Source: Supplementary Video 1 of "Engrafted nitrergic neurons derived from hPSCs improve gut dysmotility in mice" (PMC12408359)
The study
The authors make human enteric neurons from pluripotent stem cells, with a focus on neurons that produce nitric oxide (NO). They screen compounds for effects on these neurons, test candidates on mouse colon, and also transplant the neurons into mice.

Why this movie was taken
It tests a candidate compound, the adrenergic receptor agonist dexmedetomidine (1 µM), on a whole organ. Caecum and colon from 8-week-old male wild-type C57BL6 mice, faecal matter still inside, are pinned at both ends in a two-chamber bath at 37 °C and filmed in monochrome without fluorescence. The wide pouch at left appears to be the caecum. Printed labels give the solution; the control chamber (apparently bottom, "Buffer") gets only Krebs buffer. The treated chamber (apparently top) gets, per the methods, Krebs, drug, Krebs, L-NAME (NOS1 inhibitor, 2 min), L-NAME + drug, Krebs. The last frame is labelled "L-NAME + Drug", so the final wash may not be shown. The title card says 6-min treatments, 20x speed. Rulers are in view; units are not stated.

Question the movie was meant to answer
Does dexmedetomidine change colonic contractions, and does any effect depend on NOS1 activity?

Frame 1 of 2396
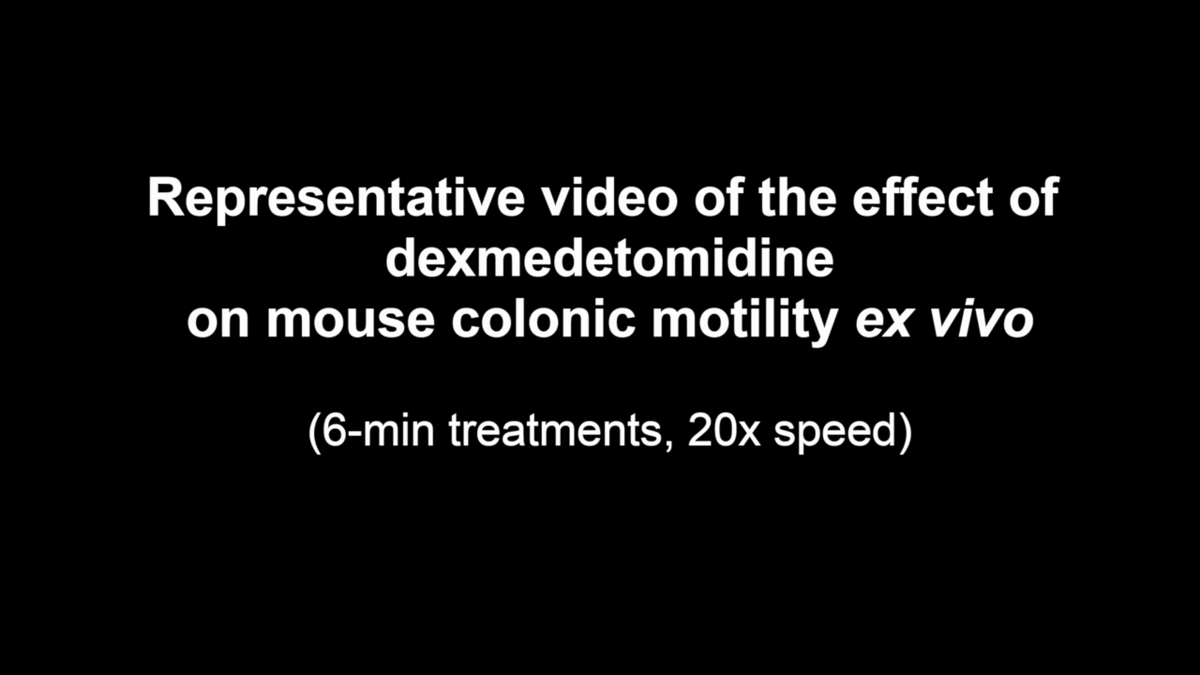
The isolated mouse colon can move its contents without the brain, because its wall carries its own motor circuit. Faecal matter stretches the wall, and the myenteric plexus between the circular and longitudinal muscle responds: excitatory motor neurons release acetylcholine and tachykinins to contract muscle, while inhibitory motor neurons release NO and purines to relax it. Interstitial cells of Cajal add pacemaker activity. From other work, NO made by NOS1 raises cGMP in smooth muscle and interstitial cells, restraining contraction and helping to coordinate propagating waves, so blocking NOS often alters or raises contractile activity.

Dexmedetomidine acts mainly on α2-adrenergic receptors. In other gut preparations, these receptors on enteric nerve terminals suppress acetylcholine release, which would quieten the colon. The drug might instead engage nitrergic neurons, directly or through the circuit. Comparing drug alone with drug plus L-NAME tests whether NOS activity is needed, although L-NAME also inhibits other NOS isoforms and may shift motility by itself. The buffer-only colon controls for spontaneous drift and rundown.

The present frame is only a title card giving 6-min treatments at 20x speed; no tissue is visible, so the colon's baseline state cannot yet be judged.

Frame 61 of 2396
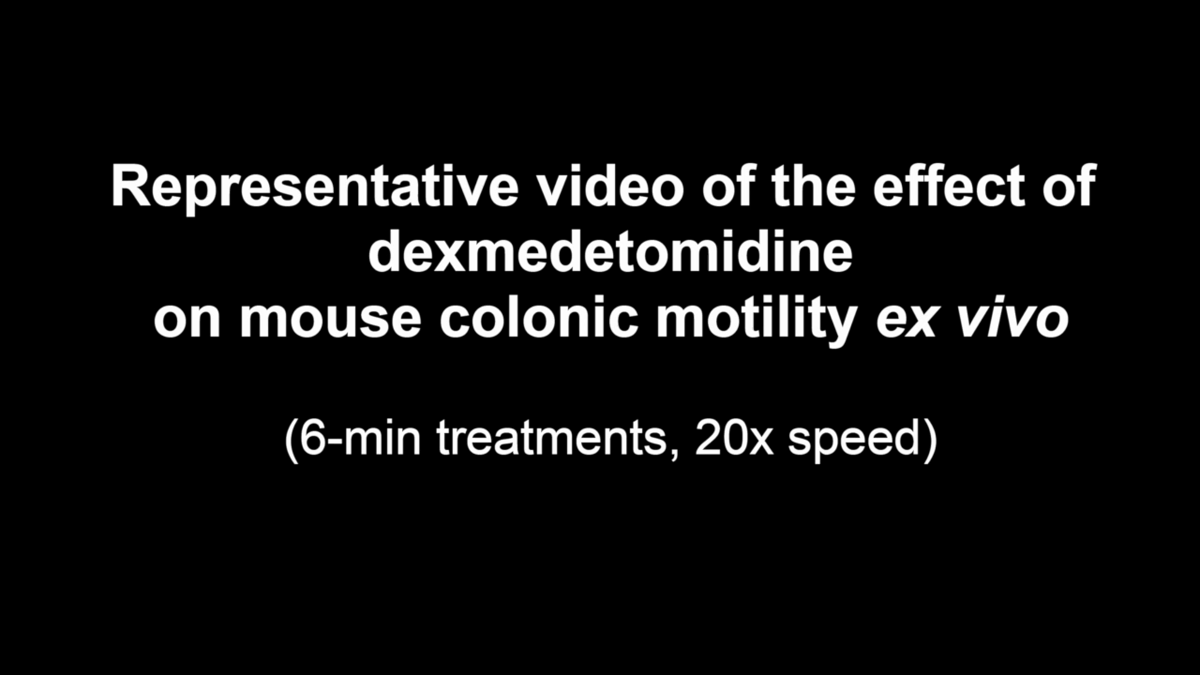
No colon is in view yet: the title card simply continues through this interval, so neither the organ's baseline contractions nor any response to dexmedetomidine can be read, and nothing in the earlier note is strengthened or weakened.

The stated 20x speed does set what the coming footage can resolve. A 6-min treatment should last about 18 s on screen. In other mouse colon preparations, neurogenic propagating contractions recur roughly every one to several minutes, so each treatment would probably hold only a handful of them. One missing or extra contraction in a single colon would therefore be weak evidence. A drug effect will be more convincing if contractions change soon after the solution is switched, recover in Krebs, and do not change in the buffer-only colon.

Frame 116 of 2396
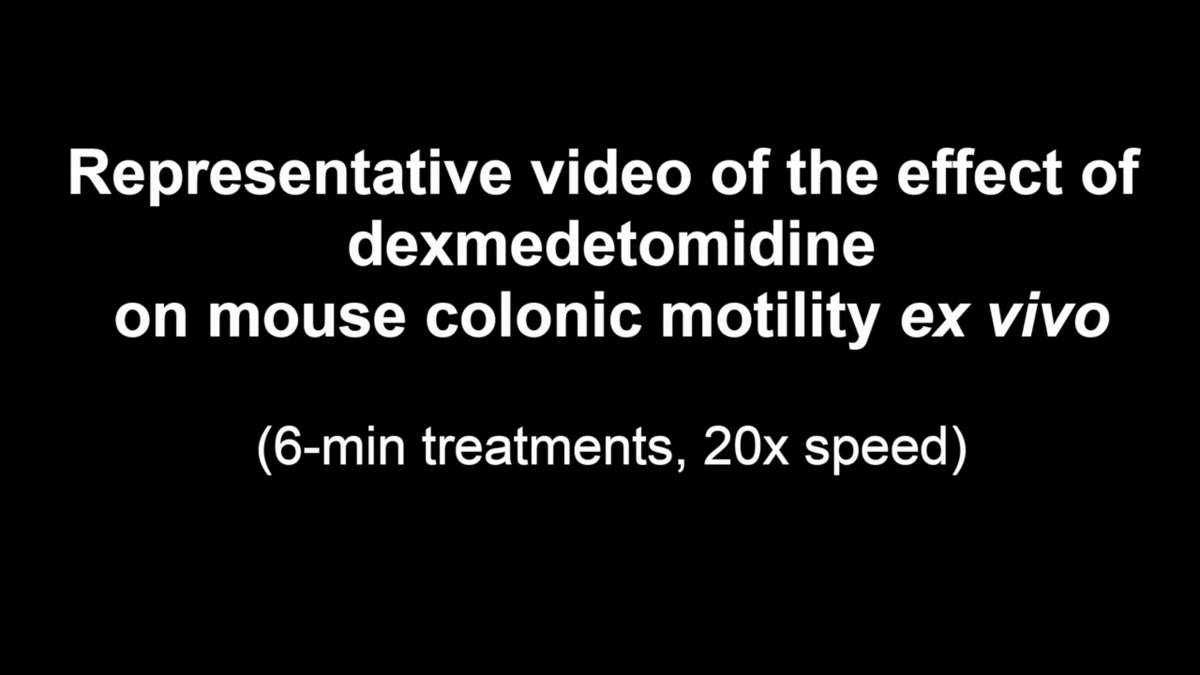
The colon is still not shown, because the title card runs through this whole interval. Nothing can yet be said about its resting contractions or its response to dexmedetomidine, and the earlier expectations stand untested.

When tissue appears, the muscle layers should leave different signatures. Circular muscle narrows the tube, and if the narrowing travels it can push faecal matter along. Longitudinal muscle shortens the wall, which in a colon pinned at both ends would probably show as straightening of bends or local sliding rather than a large loss of length. Without fluorescence, the movie will report only this mechanical output. A quieter colon could therefore reflect more NO release, less acetylcholine release or a direct effect on muscle, and only the later L-NAME step bears on the first of these.

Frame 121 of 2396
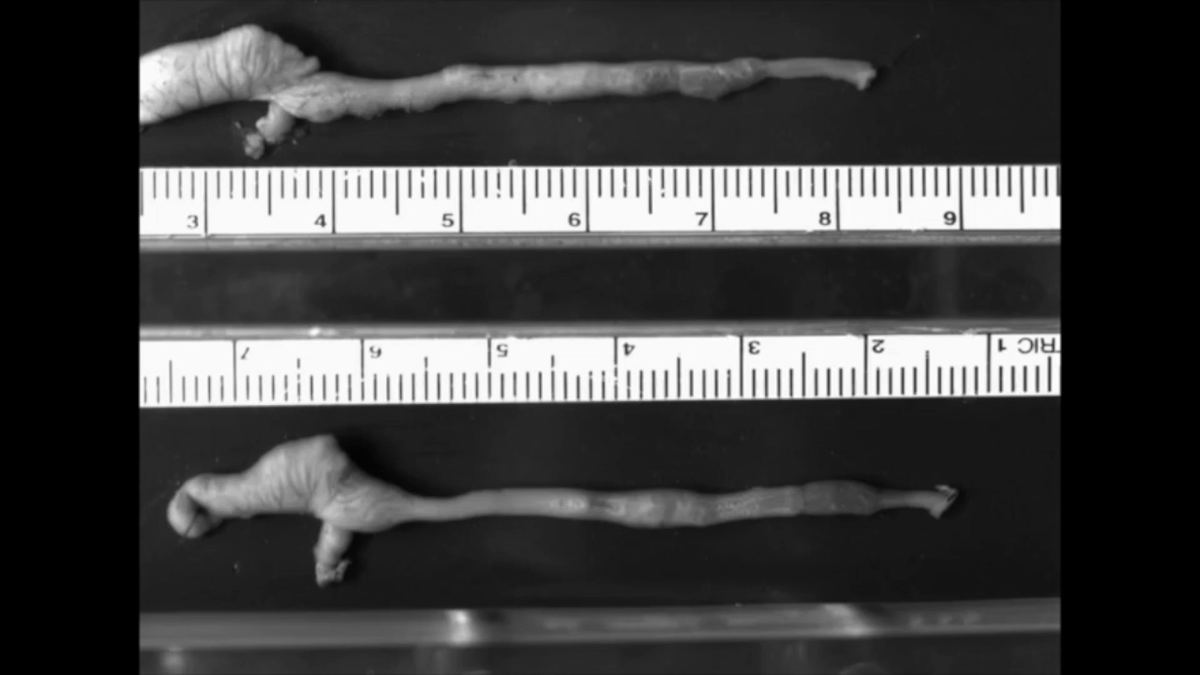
Both isolated colons now appear, each holding an uneven starting shape that reflects where contents stretch the wall and where muscle tone or emptiness leaves it narrow. The folded caecum opens into the colon beside a short stump, probably terminal ileum. The middle and distal colon are wider, with darker contents showing through the wall, while the anal end is slim and probably empty. The partial "METRIC" marking suggests the rulers read centimetres, so each colon spans roughly 4 to 5 cm.

The two organs do not start alike: just past the caecum, the buffer-chamber colon is narrower than its counterpart. That could be circular muscle contraction or simply less content, and a single posture cannot separate them. Retained contents provide distension that, in other preparations, can trigger enteric reflexes. No contraction or drug response is visible yet, so each colon is best compared with its own baseline.

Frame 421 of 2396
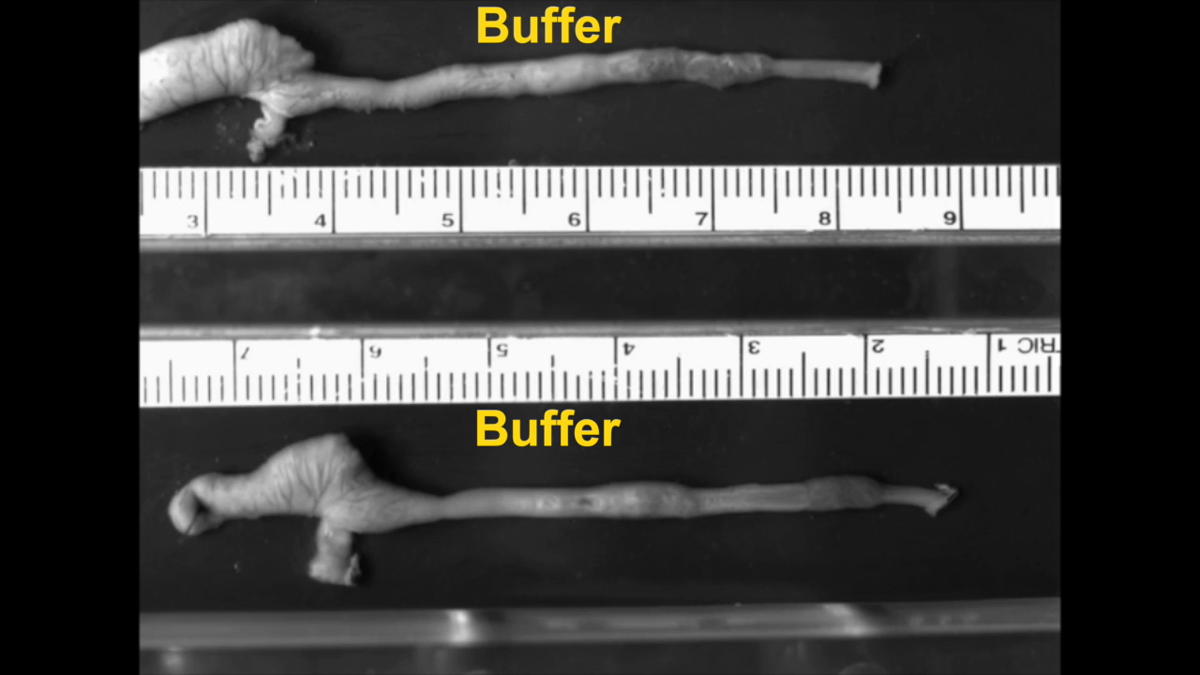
Both colons are still in plain Krebs, and both are already contracting rhythmically. In the upper organ, the first segment past the caecum bulges against the caecum while the adjacent wall narrows; the bulge then shrinks and the segment slims. Circular muscle explains the narrowing, and the bulge could be contents pushed back toward the caecum or local relaxation. On top of this the whole content-filled body swings on a cycle of about 45 s: it is drawn abruptly toward the caecum by 2–3 mm, the proximal wall kinks as it arrives, and it then drifts back more slowly. Fast pull and slow return fit longitudinal muscle shortening and then relaxing.

The lower colon is not quieter. Its mid-colon contents jump toward the caecum by 2–3.5 mm and creep back at a similar rhythm, although its wall bends less, so the motion is easy to miss. Neither colon expels anything, so this activity looks like mixing or local displacement rather than completed propulsion.

A rhythm present in both organs before any drug is the baseline against which treatment must be judged.

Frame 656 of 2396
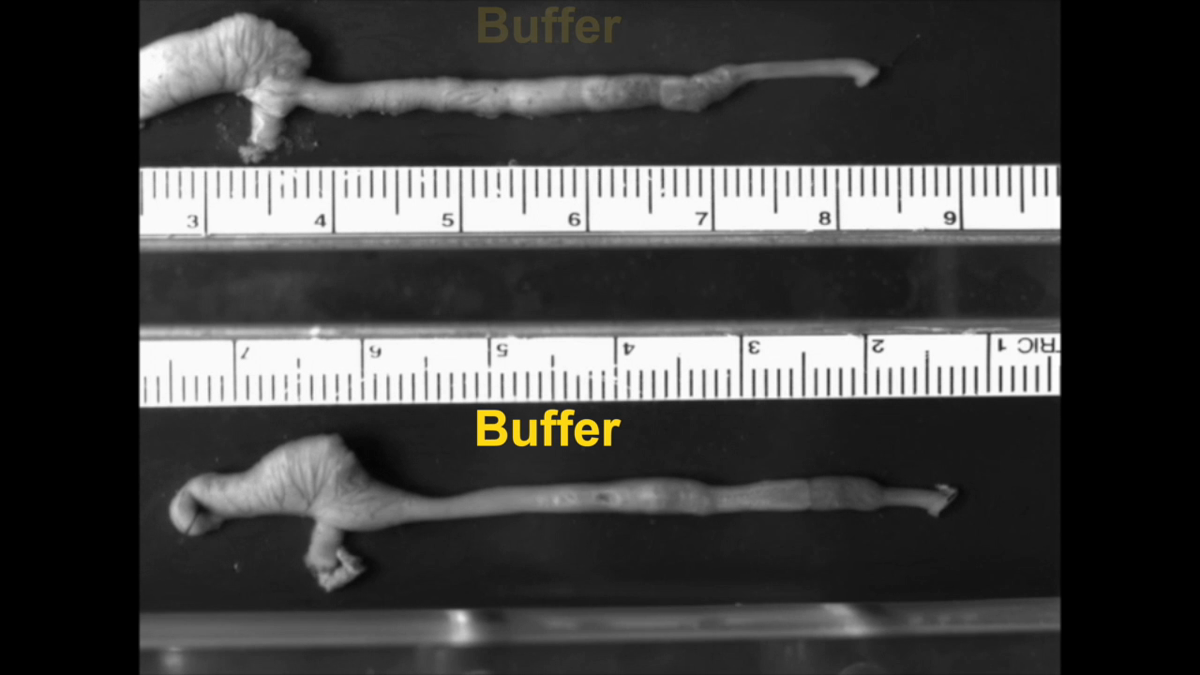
Both colons keep contracting without drug, but the activity shuttles and reshapes their contents rather than expelling them. In the upper organ, each cycle of about 45 s follows a sequence: the body first straightens and settles, then snaps toward the caecum within a few seconds by about 2–3.5 mm, the wall just past the caecum often buckles as it arrives, and the body then lifts and extends again over tens of seconds. The empty anal segment is stretched longer and thinner at each retraction, including the one under way now, in which the proximal wall is still nearly straight. Longitudinal muscle shortening along the body, pulling on the anal attachment and compressing the proximal wall, probably explains this. Circular muscle makes the shallow indentations.

The lower colon moves just as far: a dark spot within its mid-colon is drawn 2–4 mm toward the caecum and returns, about every 50 s. Both organs thus share one kind of cycle, which could be neurogenic, paced by interstitial cells of Cajal, or both.

The fading upper label probably marks the end of baseline, so the frequency and reach of this cycle are what the drug must alter.

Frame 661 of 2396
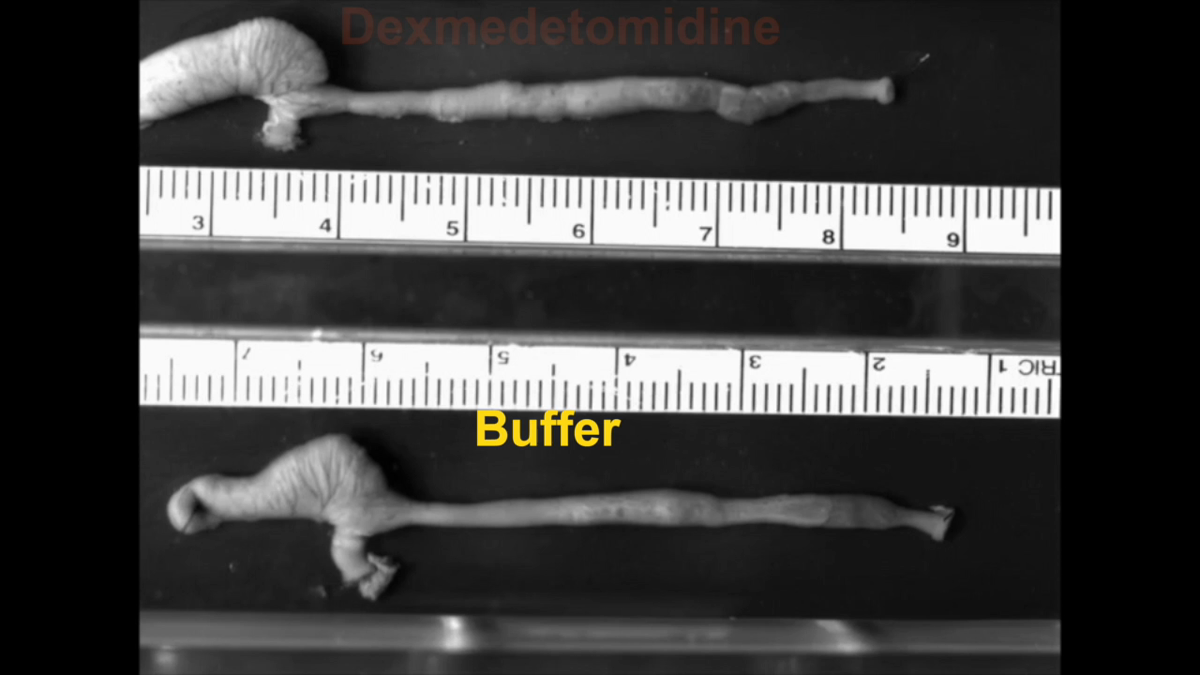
The upper colon is entering the dexmedetomidine period, but its new posture cannot yet be credited to the drug. The rulers and both organs jump together, so the footage is probably cut here and an unknown stretch of time, including the solution change, is unseen.

Measured against its ruler, the upper colon's content-filled body now reaches about 4.5 mm closer to the anus, and the empty anal segment is shorter and thicker. The first segment past the caecum has narrowed. Both the caecal edge and the anal tip also lie about 1 mm further along the ruler, so part of the shift is the whole preparation settling or being moved. The rest is close to one ordinary cycle, because this organ already swung 2–3.5 mm in plain Krebs and was retracting just before the cut. Relaxation of longitudinal muscle along the body, with circular muscle tightening behind the contents, would fit the extended phase.

The buffer-only colon has also changed, its mid-colon and distal contents lying 1–2 mm nearer the anus and its ileal stump repositioned. The test is whether the upper colon's retractions become weaker, stronger or differently timed from here.

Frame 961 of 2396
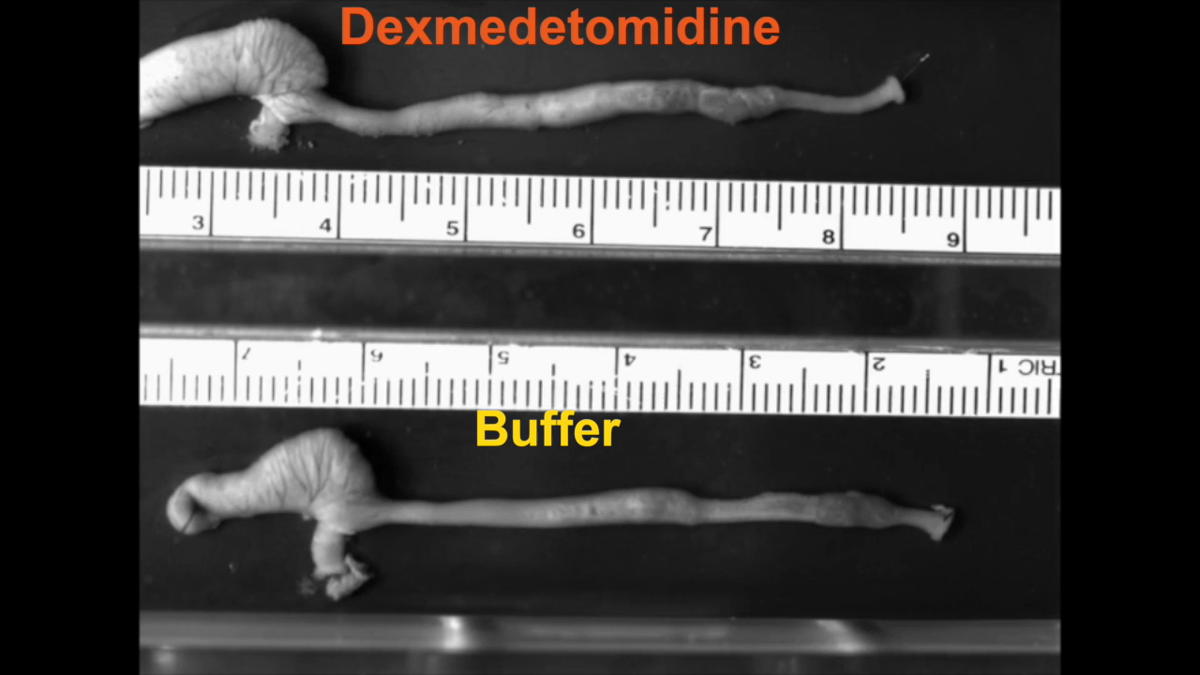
Dexmedetomidine has not silenced the upper colon: the longitudinal cycle seen in plain Krebs continues at about the same pace and reach. The content-filled body is still pulled abruptly toward the caecum and drifts back, on a cycle of roughly 50 s against about 45 s before drug, and individual retractions measure about 1.5–2.7 mm. The proximal wall buckles as the body arrives and straightens between retractions, the same sequence as at baseline but with somewhat deeper bows. Longitudinal shortening of the body compressing a slack proximal wall is the simplest explanation, so the muscle layers need not be coordinated in a new way.

The body works from a position nearer the anus than at baseline, then creeps back toward the caecum over this interval. That offset appeared across the unseen solution change, when the organ also shifted on its ruler, so lower tone through less acetylcholine release or more NO is possible but not shown. The buffer-only colon's contents also jump toward the caecum by up to about 3 mm, so this motion is not a drug effect.

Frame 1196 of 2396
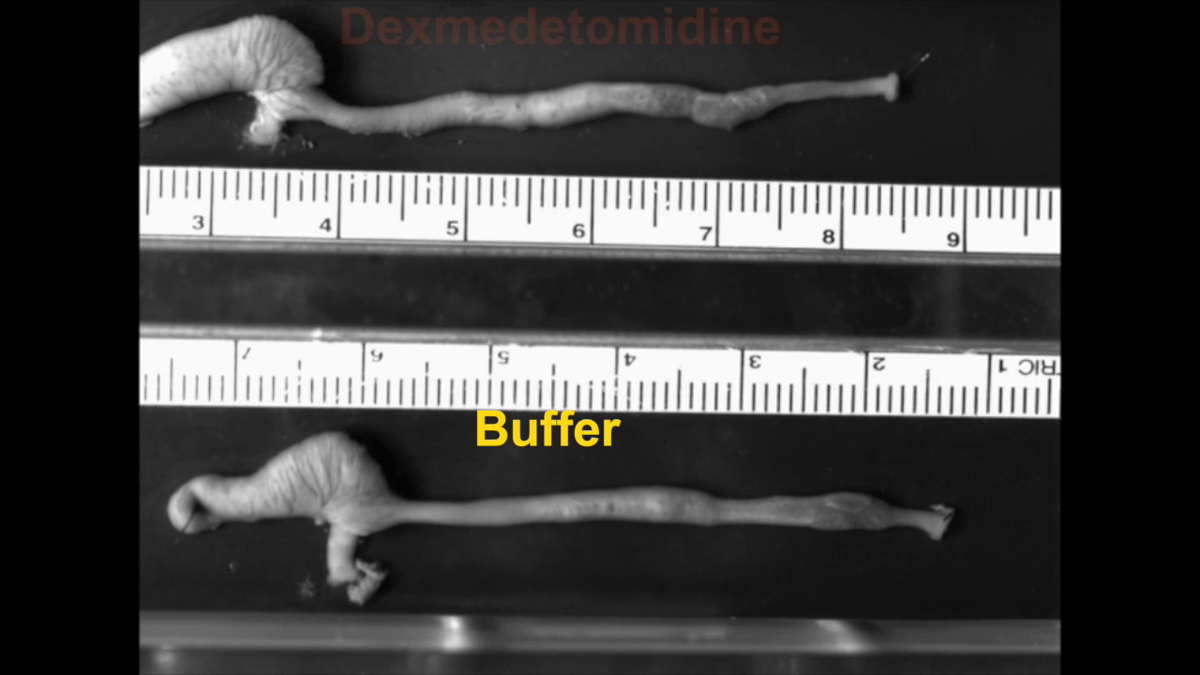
The upper colon sustains its rhythmic retractions to the end of dexmedetomidine exposure, so 1 µM drug has not paralysed the muscle. The body is pulled toward the caecum at least four more times, by about 3 mm at most and about 1.5 mm in the last, with the proximal segment bowing each time and partly relaxing as the drug label fades. When straight, this segment is slightly broader and indented; when bowed, it looks smoother and slimmer. Nothing is expelled. The retractions become modestly smaller late in the exposure, which could reflect less acetylcholine release, more NO, or simple drift. The persisting rhythm implies that excitatory drive remains, neurogenic or from interstitial-cell pacing.

The buffer-only colon is changing too. About four minutes into this period a pale-rimmed oval swelling emerges in its distal end, probably a pellet or gas pocket pressing the wall outward, and that segment widens from about 2.8 to 3.1 mm. Its mid-colon contents still jump by up to about 3 mm. Spontaneous change in an untreated organ is therefore as large as anything seen with drug. Recovery in Krebs is now the informative comparison; NOS1 involvement remains untested.

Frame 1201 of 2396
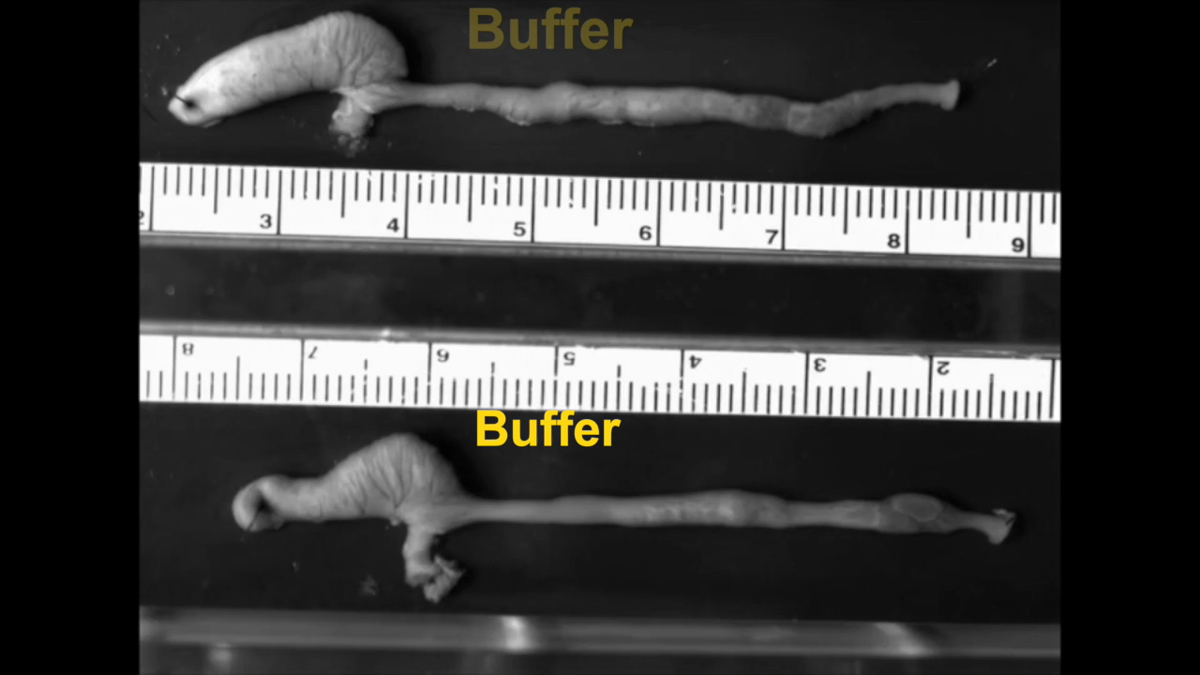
The upper colon returns to Krebs in its extended phase, which by itself cannot show whether the drug is washing out. Its proximal segment has gone from bowed to straight, and measured against its own ruler the content-filled body lies about 2 mm nearer the anus. The empty anal segment is correspondingly a little shorter and thicker, while the anal end stays within about half a millimetre of its place. This is the straight part of the cycle that recurred both in plain Krebs and in drug, and the shift is within one ordinary cycle. Relaxation of the longitudinal shortening that drew the body toward the caecum is enough to explain it.

The whole field jumps here, so an unseen solution change probably separates the two postures and their timing is unknown. In the buffer-only colon, the distal contents and their oval swelling hold position and the ileal stump shifts by about 1 mm. Dexmedetomidine is lipophilic and may leave tissue slowly, so larger retractions later in the wash would be better evidence of reversibility.

